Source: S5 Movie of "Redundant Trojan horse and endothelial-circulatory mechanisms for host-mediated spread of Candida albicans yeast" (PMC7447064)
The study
The authors inject C. albicans yeast into the yolk sac of living, transparent zebrafish larvae about 32 hours after fertilization. They image fungi and host cells to ask how host phagocytes, inflammation and blood flow relate to where the yeast are found.

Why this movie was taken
It shows neutrophils and yeast in the tail, away from the injection site. The larva is Tg(mpx:EGFP), so neutrophils are green; macrophages carry no label. The fungus is the hypofilamentous mutant cph1Δ/Δ efg1Δ/Δ expressing dTomato (red). Time-lapse microscopy was done at 44 hours post infection; the caption places the cells in tail tissue, inside a blood vessel, but nothing is labelled in the frames. Two panels of the same field: top, fluorescence only; bottom, the same fluorescence over what appears to be a transmitted-light image. There are 12 frames; the interval is not stated and no clock is printed. A scale bar is drawn but its length is not given.

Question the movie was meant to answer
What do neutrophils and yeast in the tail do over time, and how are their positions related?

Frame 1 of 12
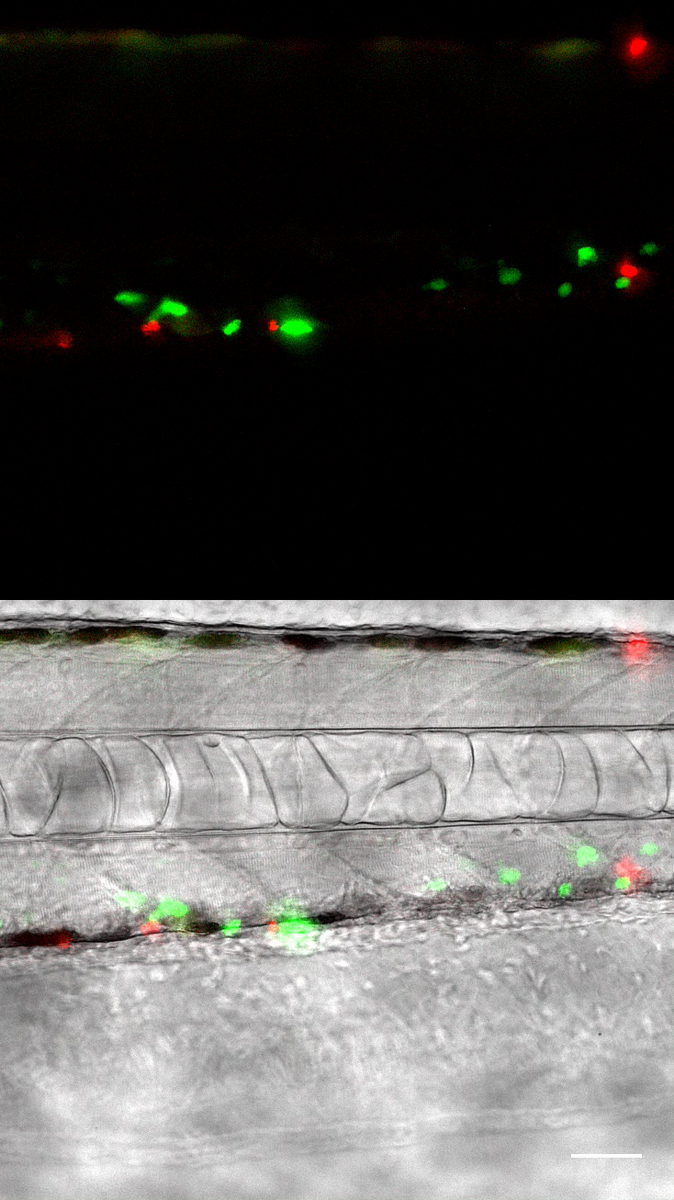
The tail of this larva, roughly three days old, is where yeast injected into the yolk sac meet the host's innate immune cells at a distance. Large vacuolated notochord cells run along its axis, flanked by myotomes with slanting boundaries; the main axial vessels normally run beneath the notochord. In zebrafish of this age, neutrophils patrol and lodge around these ventral vessels, and they can crawl toward and engulf microbes. The cph1Δ/Δ efg1Δ/Δ fungus filaments poorly, so its arrival here probably depends on being carried, free in blood or inside phagocytes, rather than on hyphal invasion.

At this moment, about ten mpx:EGFP neutrophils are strung along the ventral trunk, some rounded and others elongated, as motile neutrophils often are. Four dTomato patches lie in the same band, with another at the dorsal edge; all are compact, without visible filaments. Three of the ventral patches touch or nearly touch neutrophils, yet the signals stay largely separate, so contact is plausible but engulfment is not shown. The clumped yeast could instead sit inside unlabelled macrophages. Faint signal over the dark pigment cells is probably autofluorescence. Just below the pigmented ventral margin, a pale channel between two thin borders is packed with small refractile bodies. It is probably a vein full of blood cells, and the brightest neutrophil and its yeast lie along its upper border; without a vessel label, whether they are inside rests on the caption. The coming frames will test whether neutrophils stay with, pursue or ignore the yeast.

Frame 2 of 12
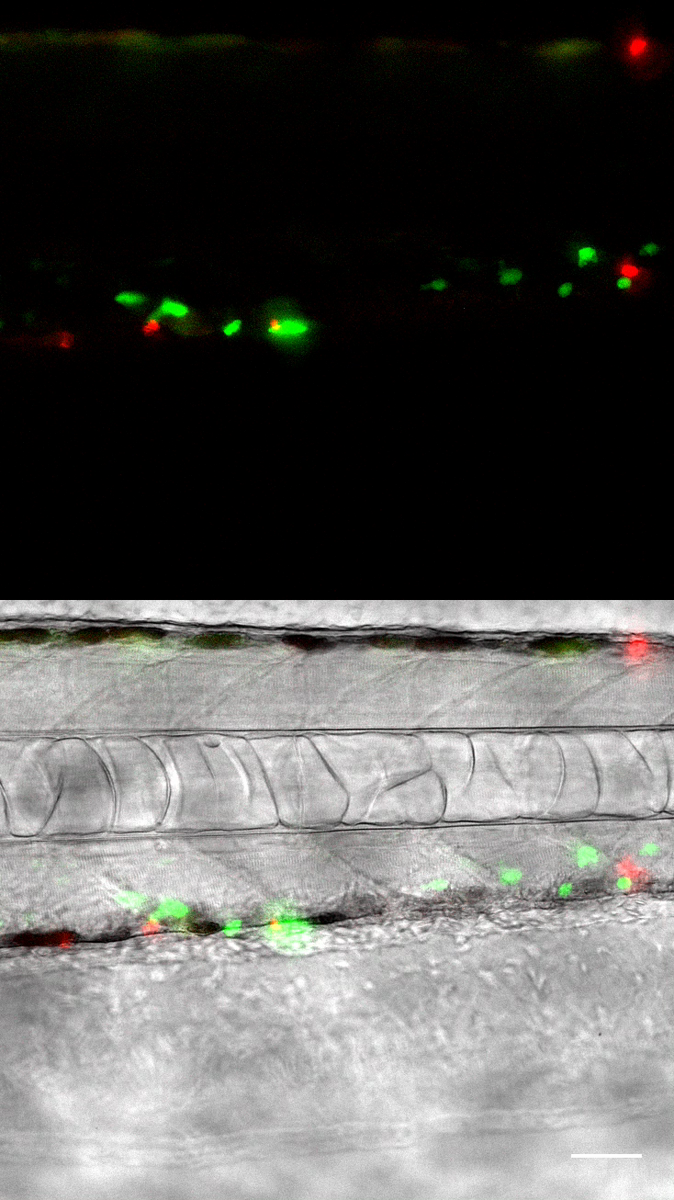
The brightest neutrophil has moved onto the small yeast cluster beside it. Its near edge has advanced further than its rear, so the cell has lengthened toward the fungus, while the yeast has hardly shifted. This fits active crawling with a protrusion at the front, driven in neutrophils generally by actin assembly, better than the pair being carried along by flow. Part of the dTomato signal now coincides with mpx:EGFP where the two were separate before, which makes contact likely and could be the start of uptake. In a widefield-like projection, though, the neutrophil could simply lie above or below the yeast, or be touching an unlabelled macrophage that already holds it.

The other neutrophils and yeast patches essentially hold position, including the neutrophil whose thin extension reaches the neighbouring cluster. Cells that stay put like this are probably adherent or lodged rather than carried in fast blood flow. One approach does not establish chemotaxis; whether the overlap persists will be more informative.

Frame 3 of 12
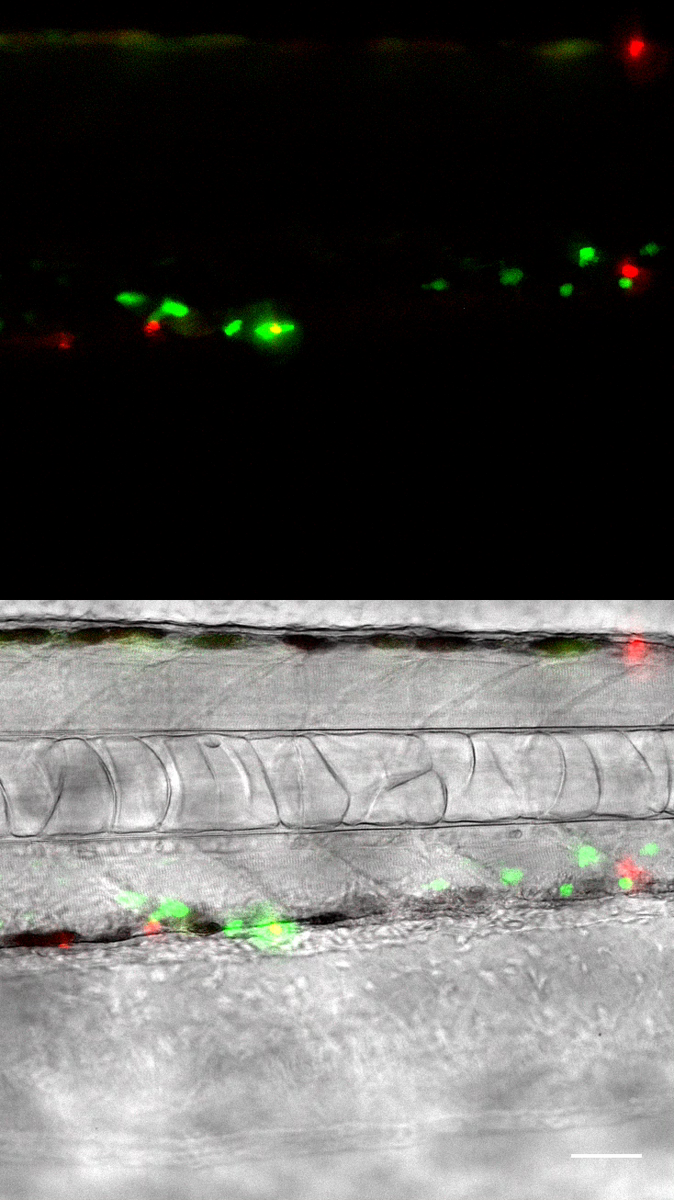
The bright neutrophil has kept crawling in the same direction, and its body now spans the yeast cluster. The whole cell has shifted, with a broad front beyond the fungus and a narrow tail behind, the polarity expected of a migrating neutrophil whose actin-rich front advances while actomyosin contraction retracts the rear. The yeast has barely moved along the vessel axis, so the neutrophil came to the fungus rather than both drifting together.

The dTomato signal, previously at the cell's leading edge, now lies within the mpx:EGFP outline as one compact spot. That strengthens the case for close contact and fits phagocytosis, but the neutrophil could also be crawling over yeast held in the tissue or in an unlabelled macrophage. If the cell moves on, yeast travelling with it would favour uptake, and yeast left behind would favour a passing encounter.

The adjacent neutrophil has not moved toward the pair, and the other neutrophils and yeast remain in place, so there is no sign yet of collective recruitment.

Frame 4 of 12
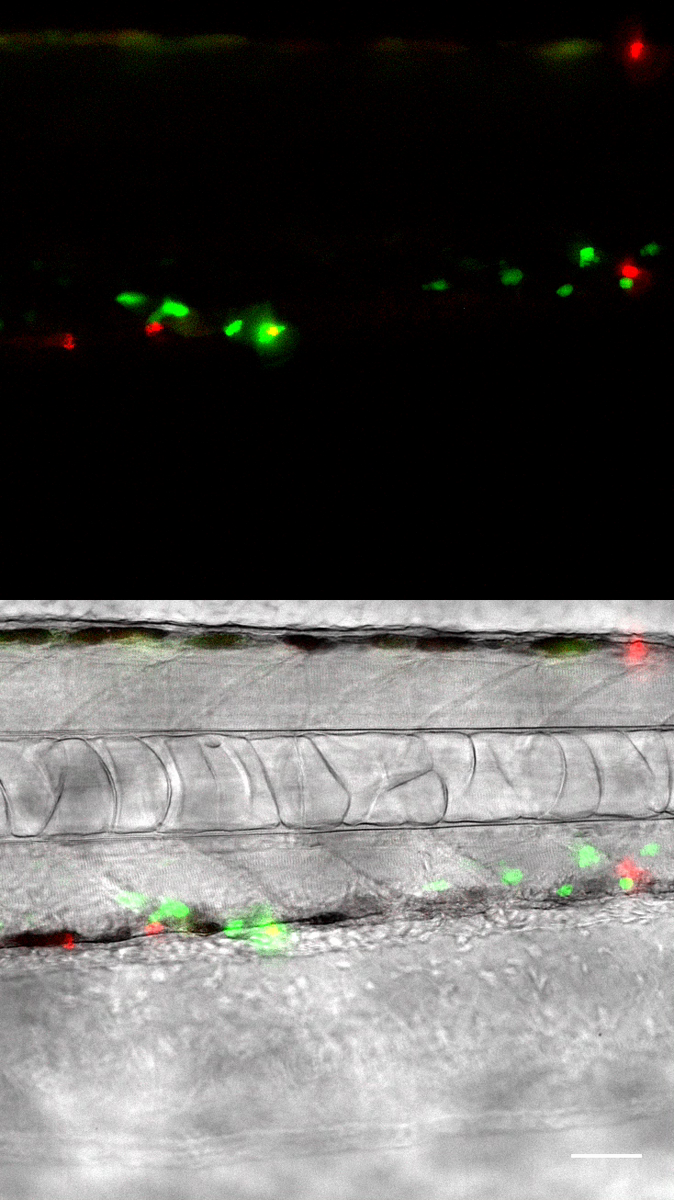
The bright neutrophil has drawn in its rear and gathered itself around the yeast. The narrow tail has shortened while the front beyond the fungus has held almost in place and broadened, leaving a shorter, bulkier cell with the compact dTomato spot still inside its mpx:EGFP outline. This is the contraction half of the crawling cycle: actomyosin probably pulled the rear forward while the front paused.

The yeast has shifted slightly, by about a third of its own width, in the neutrophil's direction of travel. That would fit a cell that has gripped its target, but the step is small. Slowing over the yeast is consistent with uptake, yet a cell merely catching up its rear during a passing crawl would look the same. The neutrophil could also be handling an unlabelled macrophage that holds the fungus.

The yeast cluster farthest along the ventral band on this side has shifted slightly toward the neutrophils with no neutrophil touching it, perhaps inside an unlabelled macrophage. The neighbouring neutrophils hold position, so recruitment is still not evident.

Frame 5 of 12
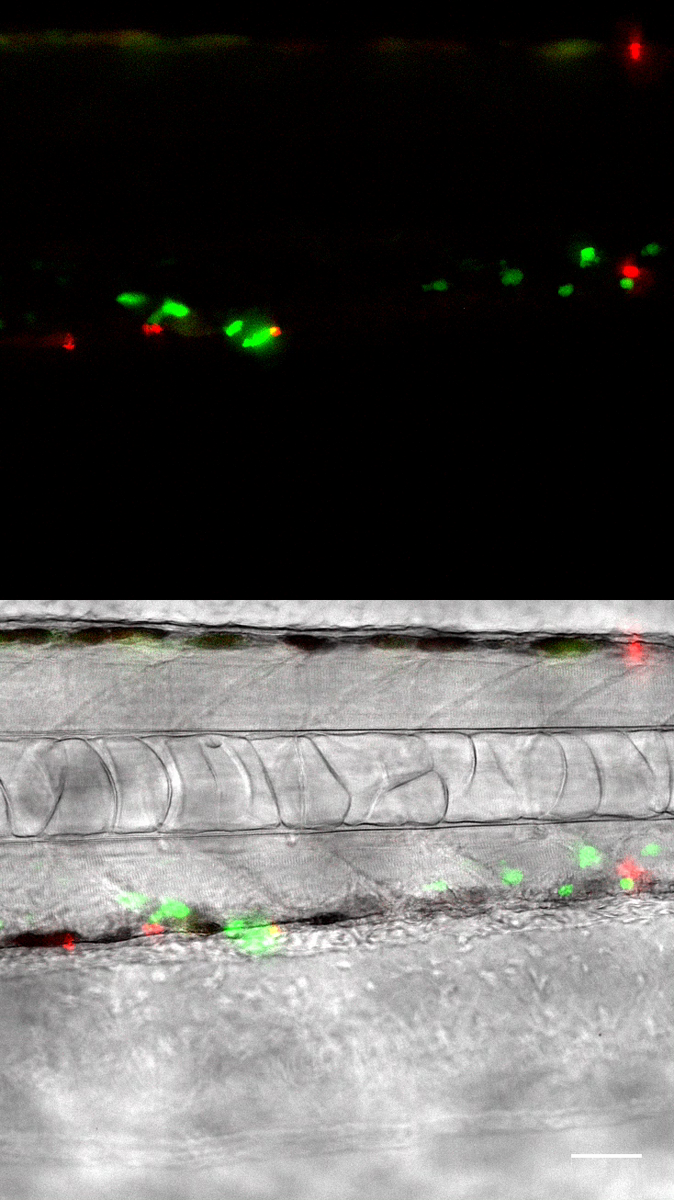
The bright neutrophil has carried on in its original direction and is crawling off the far side of the yeast. It began on one side of the fungus, passed over it, and has now stretched out again with its leading end nearing the neighbouring neutrophil. The dTomato spot has stayed almost where it was and now sits at the cell's trailing tip, partly outside the mpx:EGFP outline. The polarity is unchanged: after the pause, the actin-rich front has probably resumed protrusion, turning slightly ventrally, with the rear following.

Because the yeast did not travel with the cell body, the full-uptake reading in my earlier notes is weakened; the overlap may have been the neutrophil crawling over or probing the fungus. The remaining overlap at the tip suggests they may still be attached, and yeast held in the cell's rear is not excluded. What anchors the yeast is unclear: vessel wall, tissue or an unlabelled macrophage are all possible.

The cluster beneath the neutrophil with the thin extension has spread into two lobes, perhaps as yeast or a carrier cell rearranges. Other neutrophils hold position.

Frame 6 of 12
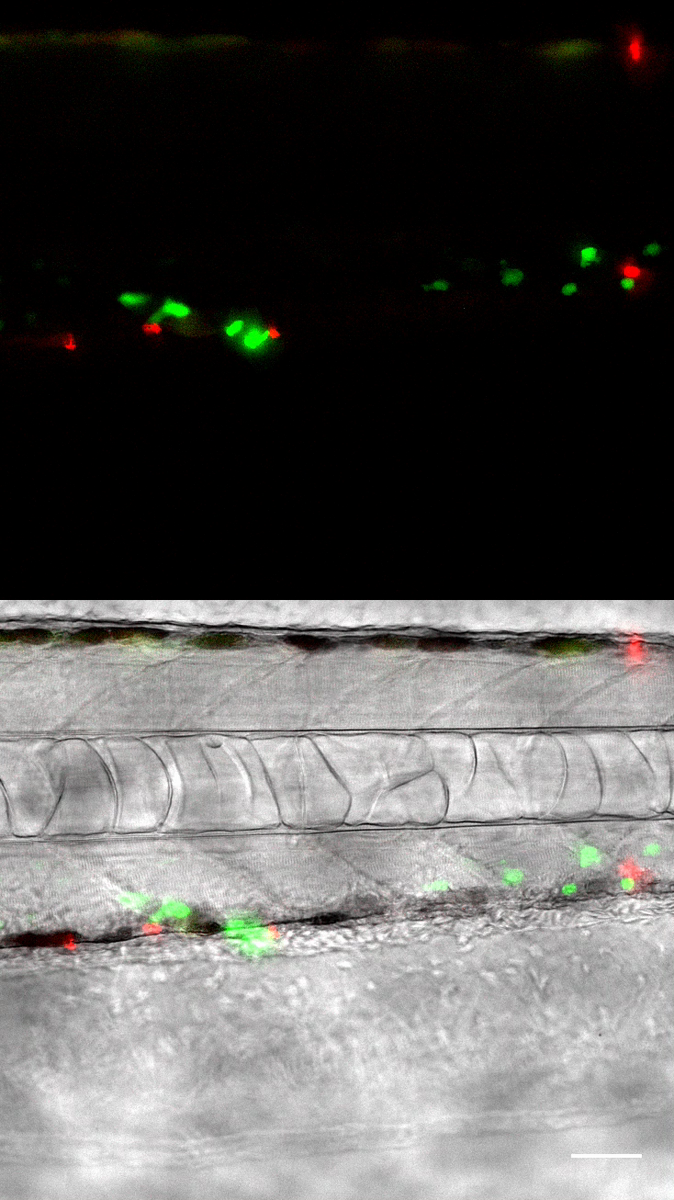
The bright neutrophil has let go of most of its overlap with the yeast. Its stretched body has shortened into a compact cell beside its neighbour, with only a short bulge still pointing at the fungus. The dTomato spot, which overlapped the cell's mpx:EGFP tip a frame ago, is now almost purely dTomato at the cell's edge and has barely moved. Retraction of the rear, probably by actomyosin contraction, would bring the cell off the yeast in this way.

Yeast left behind is the outcome that favours a passing encounter, so the uptake suggested in the notes for frames 3 and 4 is not supported, at least for this cluster. The neutrophil may have probed the fungus and failed to engulf it, or met yeast already held inside an unlabelled macrophage. The two remain close enough to touch, so re-engagement is possible.

The other neutrophils and yeast clusters essentially hold position, and none has moved in to replace it.

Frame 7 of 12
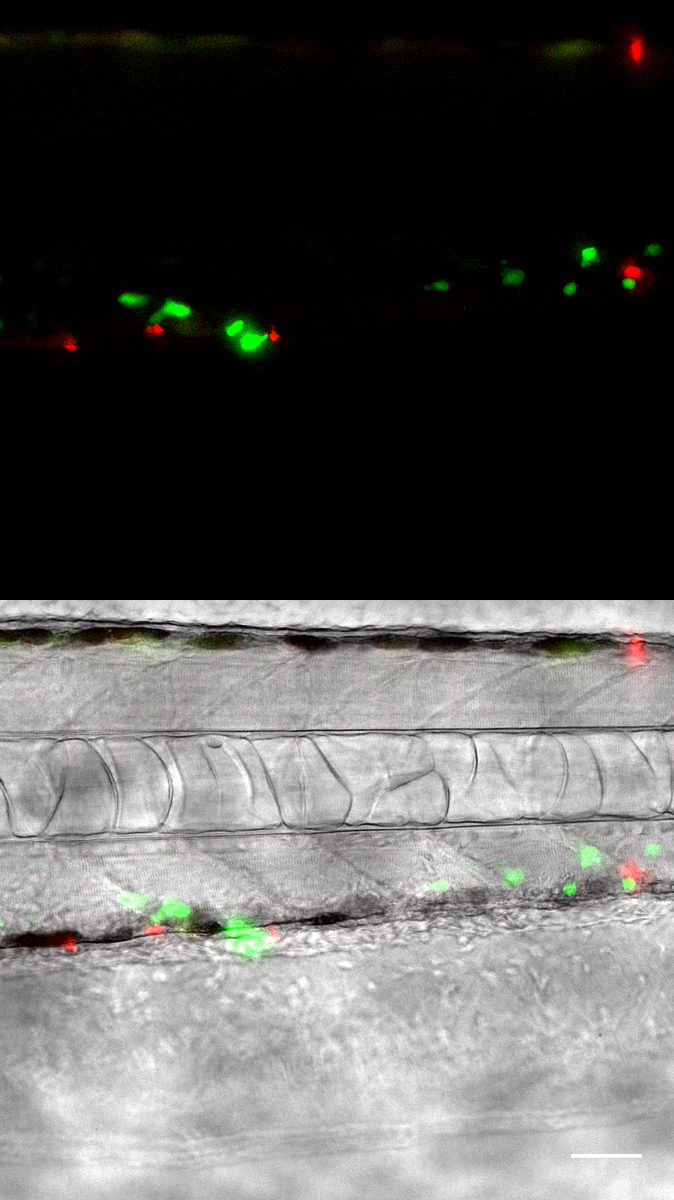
The bright neutrophil has finished disengaging from the yeast. Its body has rounded up against the neighbouring neutrophil, and its bulge has narrowed to a short, tapering process that still points back at the fungus. A thin gap now separates that tip from the dTomato spot, which has barely moved and carries no obvious mpx:EGFP. The process is probably the last part of the rear being retracted after the cell crawled past, though it could be a fine protrusion still sampling the yeast, and a membrane tether too thin or dim to see could bridge the gap.

This clean separation strengthens the case for a transient encounter over stable uptake of this cluster. It does not tell us why the cell moved on: the yeast may be firmly held by the tissue or already inside an unlabelled macrophage.

The other neutrophils stay in place, so one cell's departure is not part of a wider dispersal. The neutrophil with the thin extension has lost its slight overlap with the two-lobed cluster, although its tip still ends beside it, so that contact too looks loose.

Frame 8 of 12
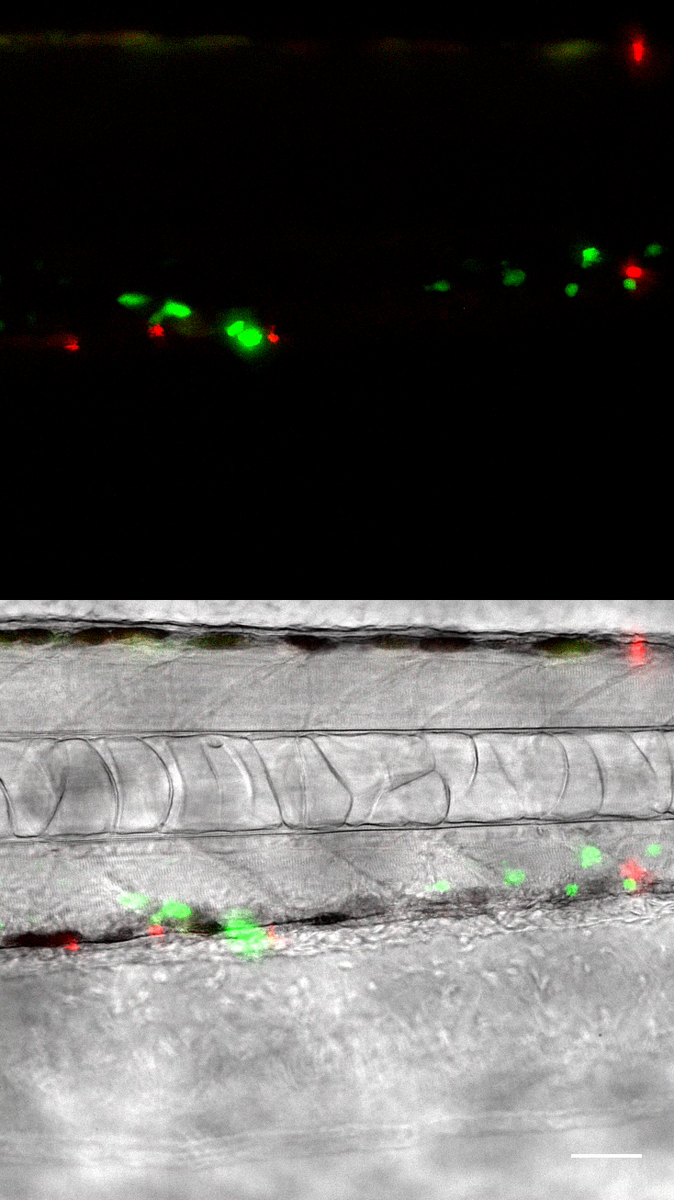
The bright neutrophil has retracted the last of its process from the yeast and rounded up tightly against its neighbour. Its mpx:EGFP outline is now compact, with no tip aimed at the fungus, and the gap to the dTomato spot is wider even though the yeast has hardly moved. The frame 7 process therefore looks more like a withdrawing tail than a probe still sampling the yeast. With no front or rear visible, the cell has probably lost polarity for now, as neutrophils often do between bouts of crawling. It could also be settling into adhesion with its neighbour, although touching outlines do not prove that the two cells interact.

Elsewhere, neutrophils and yeast keep their places apart from a slight shift shared by the whole field. The small rounded neutrophil overlapping the largest ventral cluster stays with it, so neutrophil–yeast associations here differ in how long they last. Persistent overlap alone still does not show uptake.

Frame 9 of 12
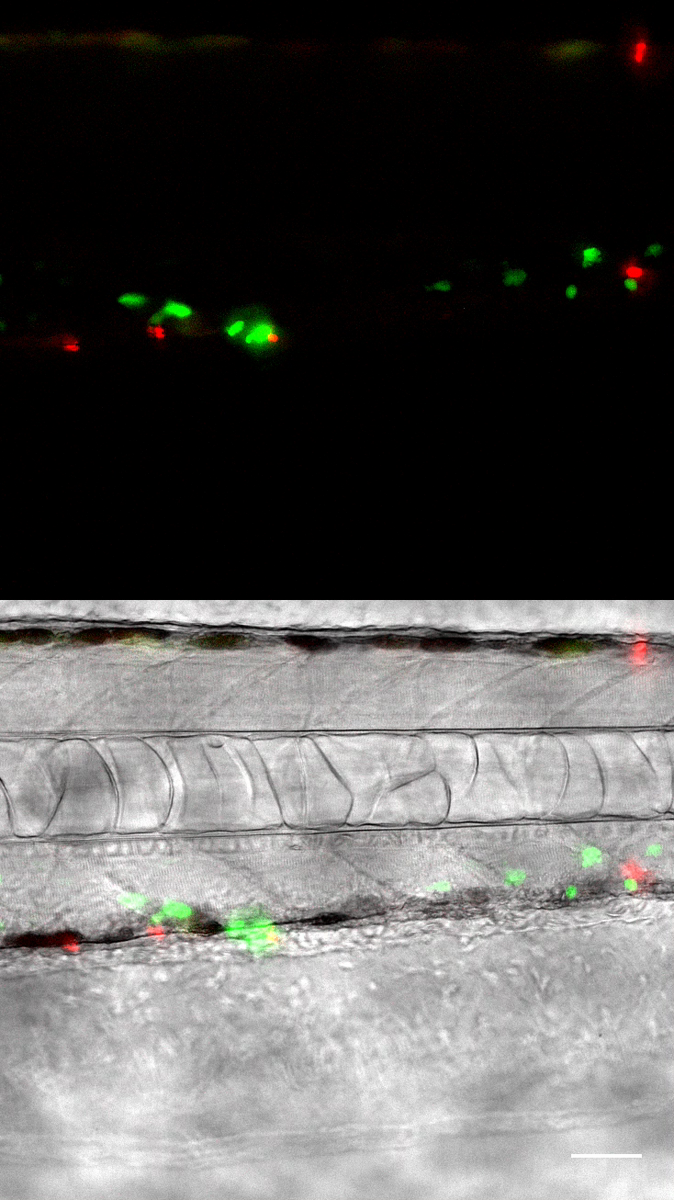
The bright neutrophil has reversed for the first time and returned to the same yeast. Its rounded body has stretched away from its neighbour, opening a gap between the two cells, with a broad front over the fungus and a narrower lobe behind. Part of the dTomato spot now coincides with mpx:EGFP at this leading edge, while the yeast has scarcely moved, so the gap closed because the neutrophil advanced.

The cell first crossed the yeast from one side and left on the other; it now comes back from that far side, with a new front built where its tail had been. The separation I read in frames 7 and 8 as the end of a passing encounter was only a pause between contacts. Turning back toward the same spot makes a local cue more likely, perhaps from the fungus or from an unlabelled macrophage holding it, although back-and-forth crawling confined by a vessel could also produce it. Renewed overlap does not show uptake, since the first overlap came apart.

The neighbour did not follow, so the two cells were not firmly bound together. Elsewhere, neutrophils and yeast essentially hold position.

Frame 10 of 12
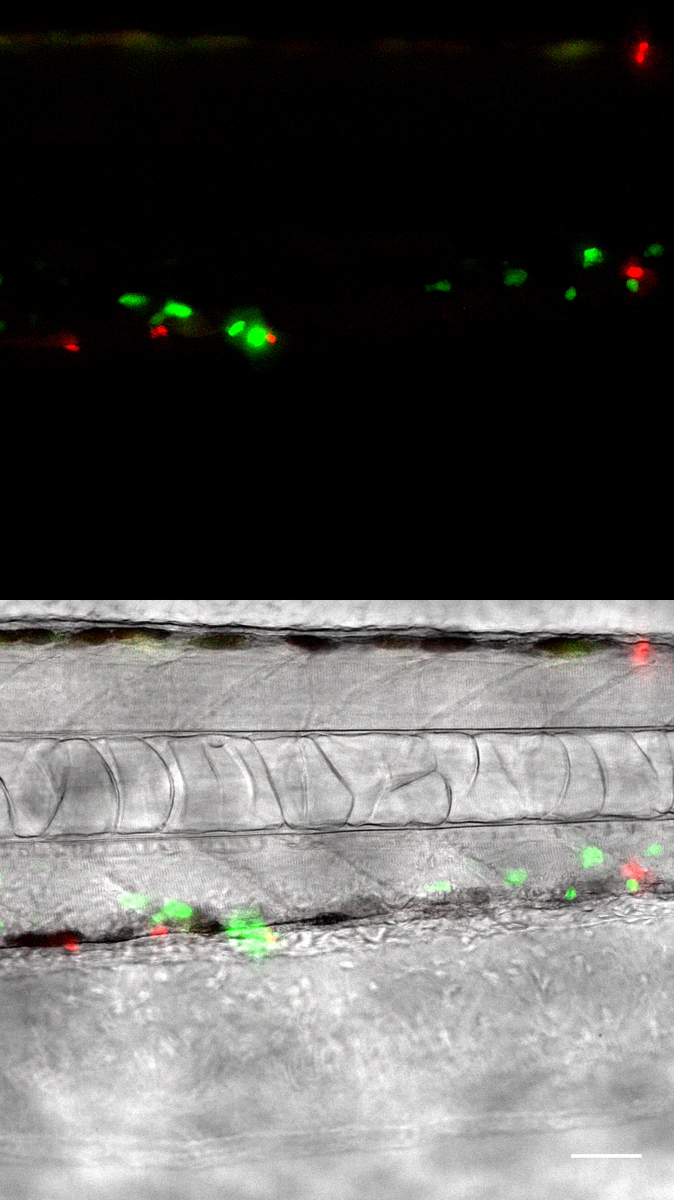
The bright neutrophil has stopped its second advance and rounded up while still touching the yeast. The rear lobe has been drawn in and the broad front has pulled back slightly, so its mpx:EGFP outline is now nearly circular. The cell has probably lost polarity again, as its actin-rich front collapses and its cortex contracts.

The dTomato spot remains at the cell's margin with only slight overlap, and has barely moved. The neutrophil therefore looks apposed to the yeast rather than wrapped around it, and this second contact has so far produced less overlap than the first. It could be adhering to the fungus or to an unlabelled macrophage holding it, or simply pausing before another retreat.

The neighbour stays close by without joining, and the other neutrophils and yeast clusters hold position. Repeated engagement by one cell, without recruitment of others, remains the pattern here.

